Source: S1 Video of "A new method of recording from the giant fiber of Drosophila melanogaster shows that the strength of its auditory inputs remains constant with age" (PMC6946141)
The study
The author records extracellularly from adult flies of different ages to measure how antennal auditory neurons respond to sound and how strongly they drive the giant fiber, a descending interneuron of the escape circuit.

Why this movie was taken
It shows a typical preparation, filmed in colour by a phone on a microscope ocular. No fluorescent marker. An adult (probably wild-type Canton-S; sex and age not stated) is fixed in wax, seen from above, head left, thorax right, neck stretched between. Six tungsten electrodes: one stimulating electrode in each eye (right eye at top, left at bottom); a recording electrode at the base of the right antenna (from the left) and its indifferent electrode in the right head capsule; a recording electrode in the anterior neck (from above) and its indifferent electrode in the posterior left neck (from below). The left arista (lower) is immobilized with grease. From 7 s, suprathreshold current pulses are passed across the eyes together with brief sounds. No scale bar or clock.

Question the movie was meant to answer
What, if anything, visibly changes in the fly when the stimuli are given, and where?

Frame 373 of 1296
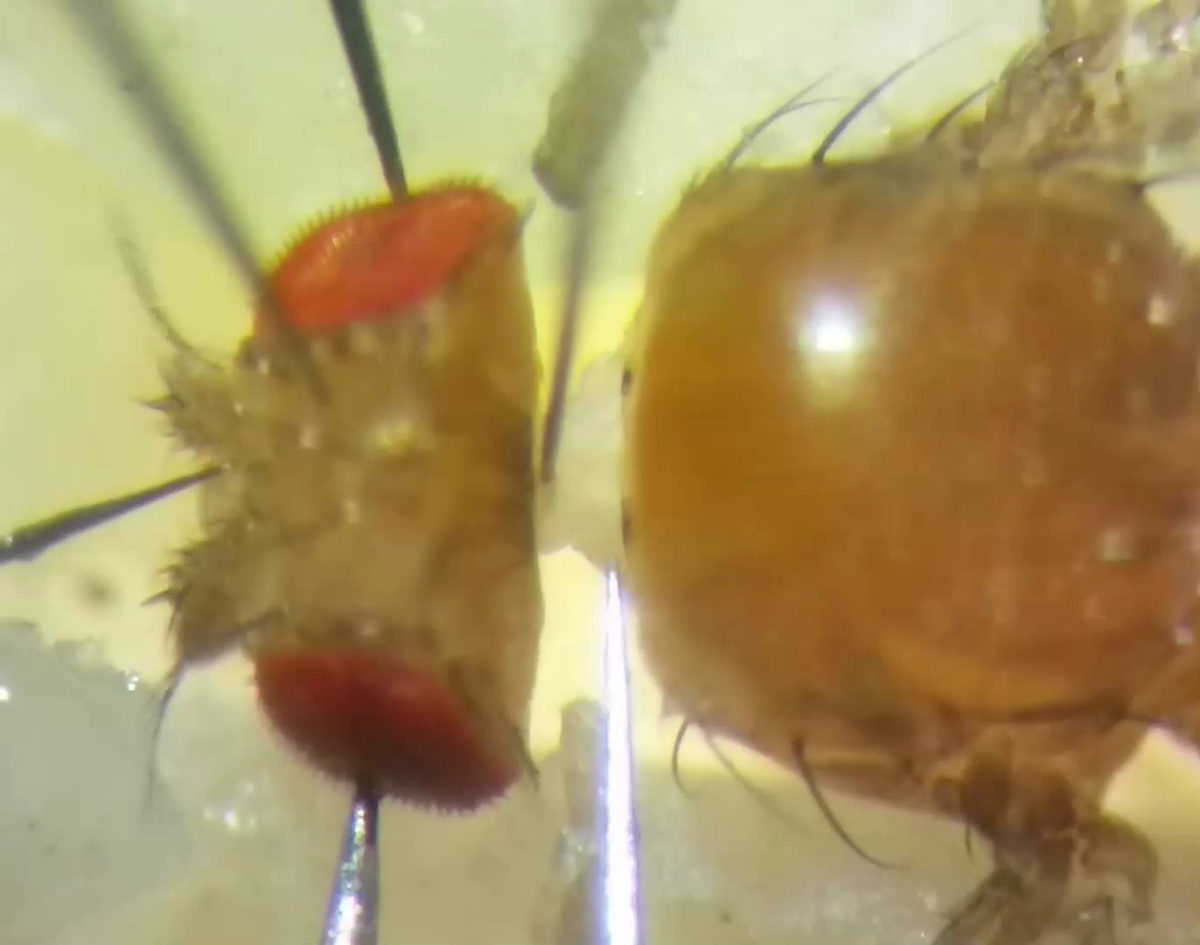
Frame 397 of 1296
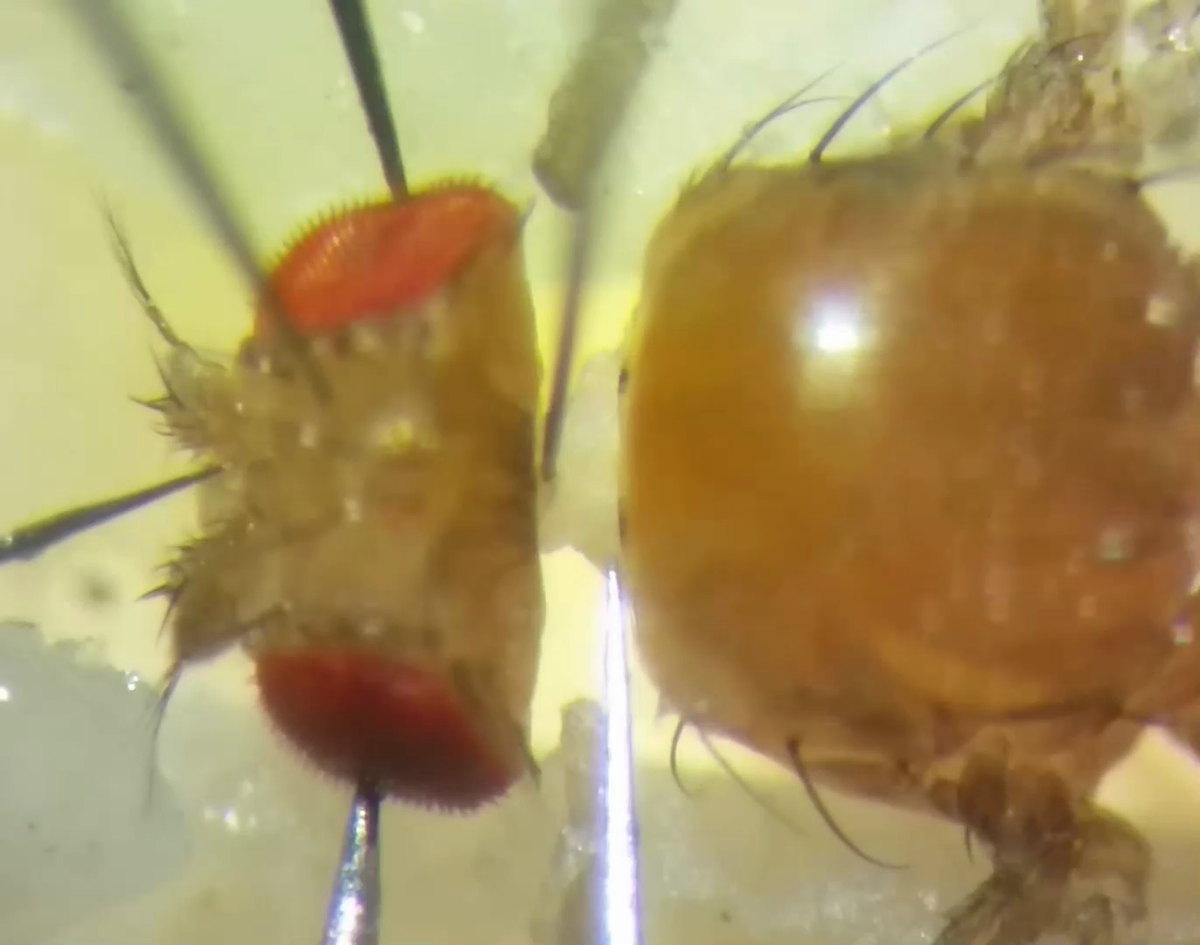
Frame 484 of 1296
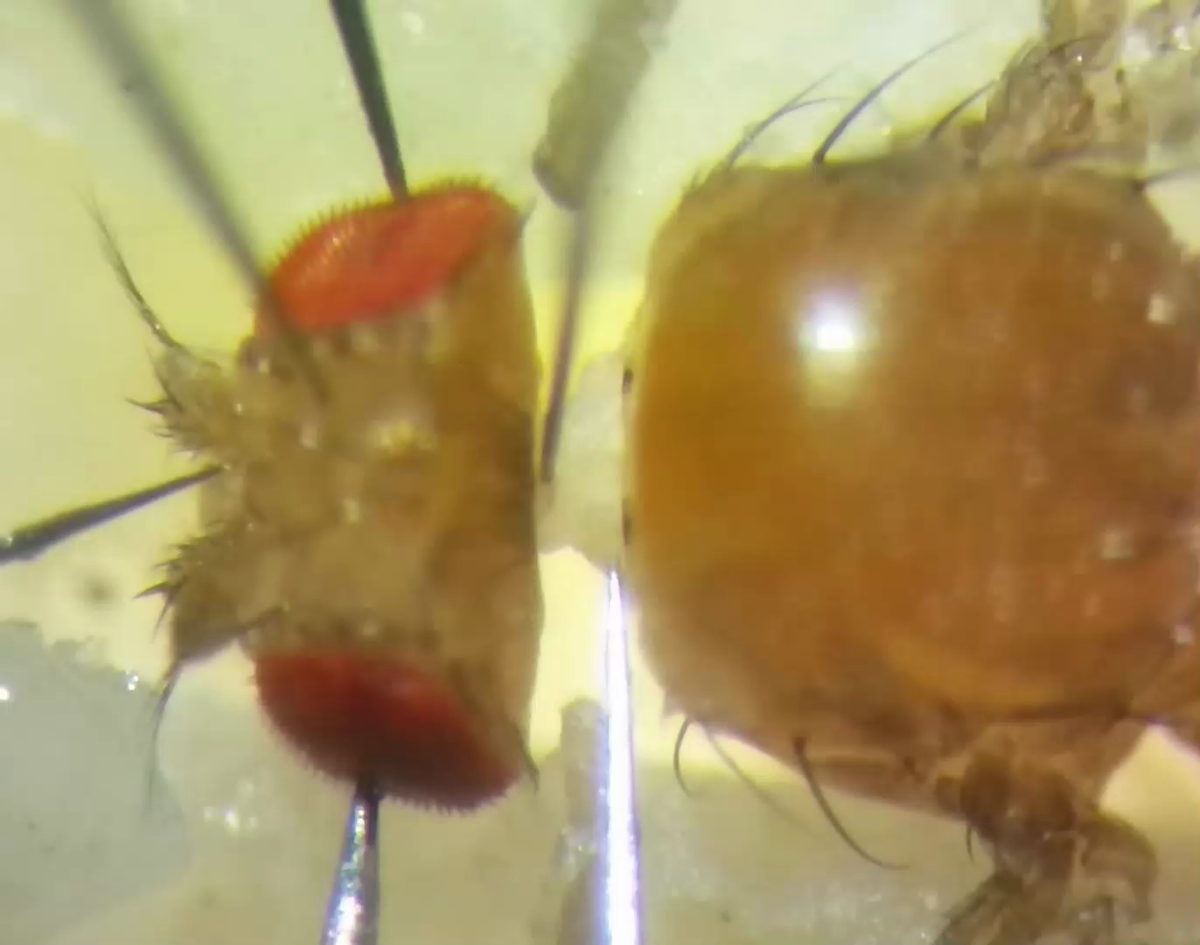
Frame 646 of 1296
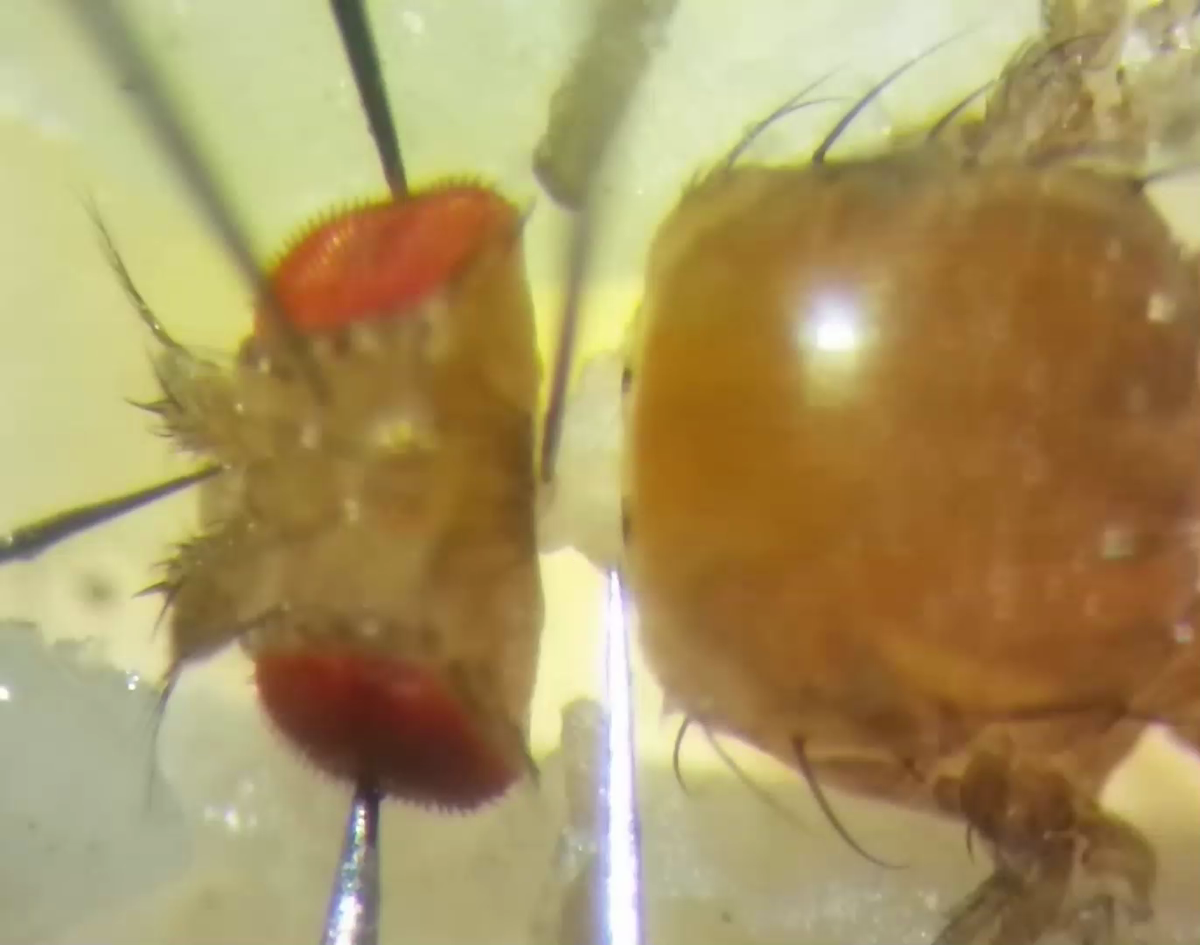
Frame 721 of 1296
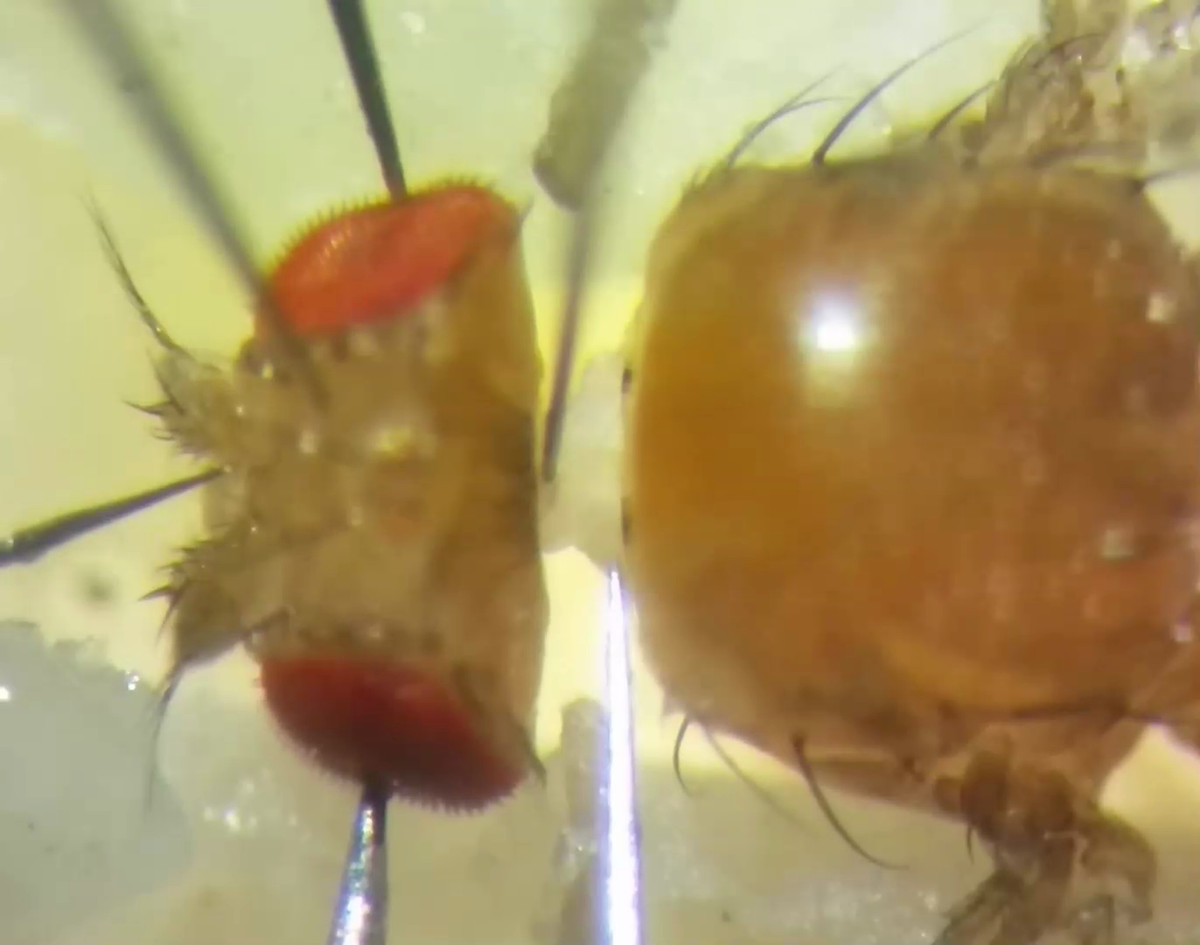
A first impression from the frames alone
Three slow retractions each begin within roughly half a second after a jerk. Seen: after the jerks at 373, 739 and 1249 the antennae do not recover normally. They are drawn back again from about 382, within 742-757, and from about 1255, with head retraction each time; the thorax advances clearly in the first two and hardly in the third. Inference: the shared early delay suggests a late, all-or-none second component triggered by some pulses (3 of about 15), rather than purely spontaneous struggling. This revises the summary's wording that the pulls simply begin between stimulus times. The sample is three, and the second case was preceded by a head turn from about 697, so chance and prior state remain possible.

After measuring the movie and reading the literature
Slow pulls only sometimes follow the escape jerk
A restrained fly shocked 15 times across the eyes made three large slow pulls of its antennae and head; two began a fraction of a second after a shock, but the third was already under way more than a second before the shock it was credited to, so a fixed delayed reaction is not shown.

The tests that would settle this, randomly timed shocks, a long unstimulated record and muscle recordings, cannot be run: there is one fly, one movie and no control.

Each shock fires the giant fiber; the author reports a backward antennal twitch and a jump-muscle contraction. Does a second, slow withdrawal follow some shocks after a shared short delay?

I tracked antennae, eyes, head, thorax and fixed wax, subtracting wax motion. Fifteen jerks recur every 72.9 frames, about 2.4 s if 30 fps.

Three large slow pulls are real, and 2 of 3 follow a shock as described. After 373 the antenna begins to recover, is drawn back again from 382, the head follows and the thorax comes forward from about 387. After 1249 the antennae go back from 1255 and the head from about 1260, with almost no thoracic movement. Wax is steady in both.

The second pull breaks the rule. The left side of the head turns back from about 697 and has travelled 6-7 px by 724, before the jerk at 739; edge positions measured separately agree. A further head step follows 739, but the thorax advances only from 766-769, nearly a second later, while the whole field shifts by up to 3 px.

Some measurements favour the reader. A renewed head pull follows exactly 3 of 15 shocks, 1.4 px or more against at most 0.4 after the other 12. With the jerk masked, head motion after the true shocks ranks high among shifted trains (p=0.04-0.16, uncorrected); antenna and thorax do not. Onset clustering is p=0.009 with the reader's lags but p=0.48 with the measured start of pull 2. Antennal redraws also follow 229 and 446 without a head pull, and thoracic size is graded, so 'all-or-none' is not established.

The still start lasts only 7.6 s; about 0.65 pulls would be expected, so its silence says little.

I favour struggling or bracing bouts, perhaps made likelier by recent shocks, over a fixed late phase of the response. Cause, muscles and neurons are untested. A convulsive afterdischarge is unlikely: it takes high-frequency trains and suppresses the pathway, whereas jerks continue. A slower parallel pathway remains possible. The nearest paper is the source itself. It does not describe the pulls in what I read; its traces cover milliseconds, though some signals are not locked to the stimulus. New here is only the pull behaviour of this fly.

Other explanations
1. Distinct late second component, triggered by some pulses at a shared short delay (the reader's idea): about 25%. For: 2 of 3 onsets; the present/absent gap in head pulls (3 of 15); head-coupling p values down to 0.04; the reader's own three lags (9, about 10, 6) cluster, p=0.009. Against: with the measured first movement of pull 2 (lag 34) p=0.48; thorax lags 14 and 28, p=0.39; antennal redraws also after 229 and 446 without head pull; size and thoracic share are graded. A post-hoc set of six bouts gives p=0.035, a hint only. 'All-or-none' is therefore neither shown nor excluded.
2. Stage or camera artefact as a whole explanation: about 2%. Wax is steady within about 0.3 px in pulls 1 and 3 and moved little at the start of pull 2. It contaminates 721-790, and a touch there could have contributed to the second step of pull 2.
3. Electroconvulsive-type afterdischarge: about 3%. It needs high-frequency trains (200 Hz, 300 ms to 2 s) and is followed by pathway failure; here single pulses are described and jerks continue.
4. Passive rebound of stretched neck or electrodes: about 5%. It should follow every pulse; 12 of 15 show no renewed head pull.

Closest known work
PMC6946141 (source; opened): nearest. Same fly; reports the fast antennal twitch and TTM contraction, and large connective signals not locked to the stimulus. What is left: slow antennal, head and thoracic pulls lasting over a second, seen in this one fly.
PMC2762903 (opened, passages): all-or-nothing seizure discharge after brain stimulation of a waxed fly; differs in needing 200 Hz trains and blocking later giant fiber responses.
PMC8805199 (opened, passages): initial discharge, failure, delayed discharge after high-frequency stimulation; flight-muscle spikes, with a failure period not seen here.
PMC12115834 (opened, passages): the giant fiber is one of several parallel escape pathways; makes a slower non-giant component conceivable, but concerns free take-off.
PMC4599031, PMC6031430, PMC11215313 (abstracts only): descending pathways for antennal grooming and other behaviours; the abstracts do not mention this timing.
Nine open-access title/abstract searches found no paper on slow neck or antennal retraction after giant fiber stimulation; this is a limited search.

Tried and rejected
First circular-shift test (ranks 14-22 of 73) let the decay of the jerk into its window and was biased against coupling; the jerk-masked version replaces it and is kinder to the reader for the head, not for antenna or thorax. Automatic onset detection uses long windows and dates onsets up to about 15 frames early; it was used only to list bouts and it again places pull 2 before the 739 jerk. Whole-frame difference was dominated by a compression-like rhythm. Pulses ending pulls: release of pull 2 coincides with the pulse at about 812, but pull 1 relaxes from 433, before the pulse at about 446. The thoracic highlight moves opposite to cuticle marks in pull 1 and was not used.

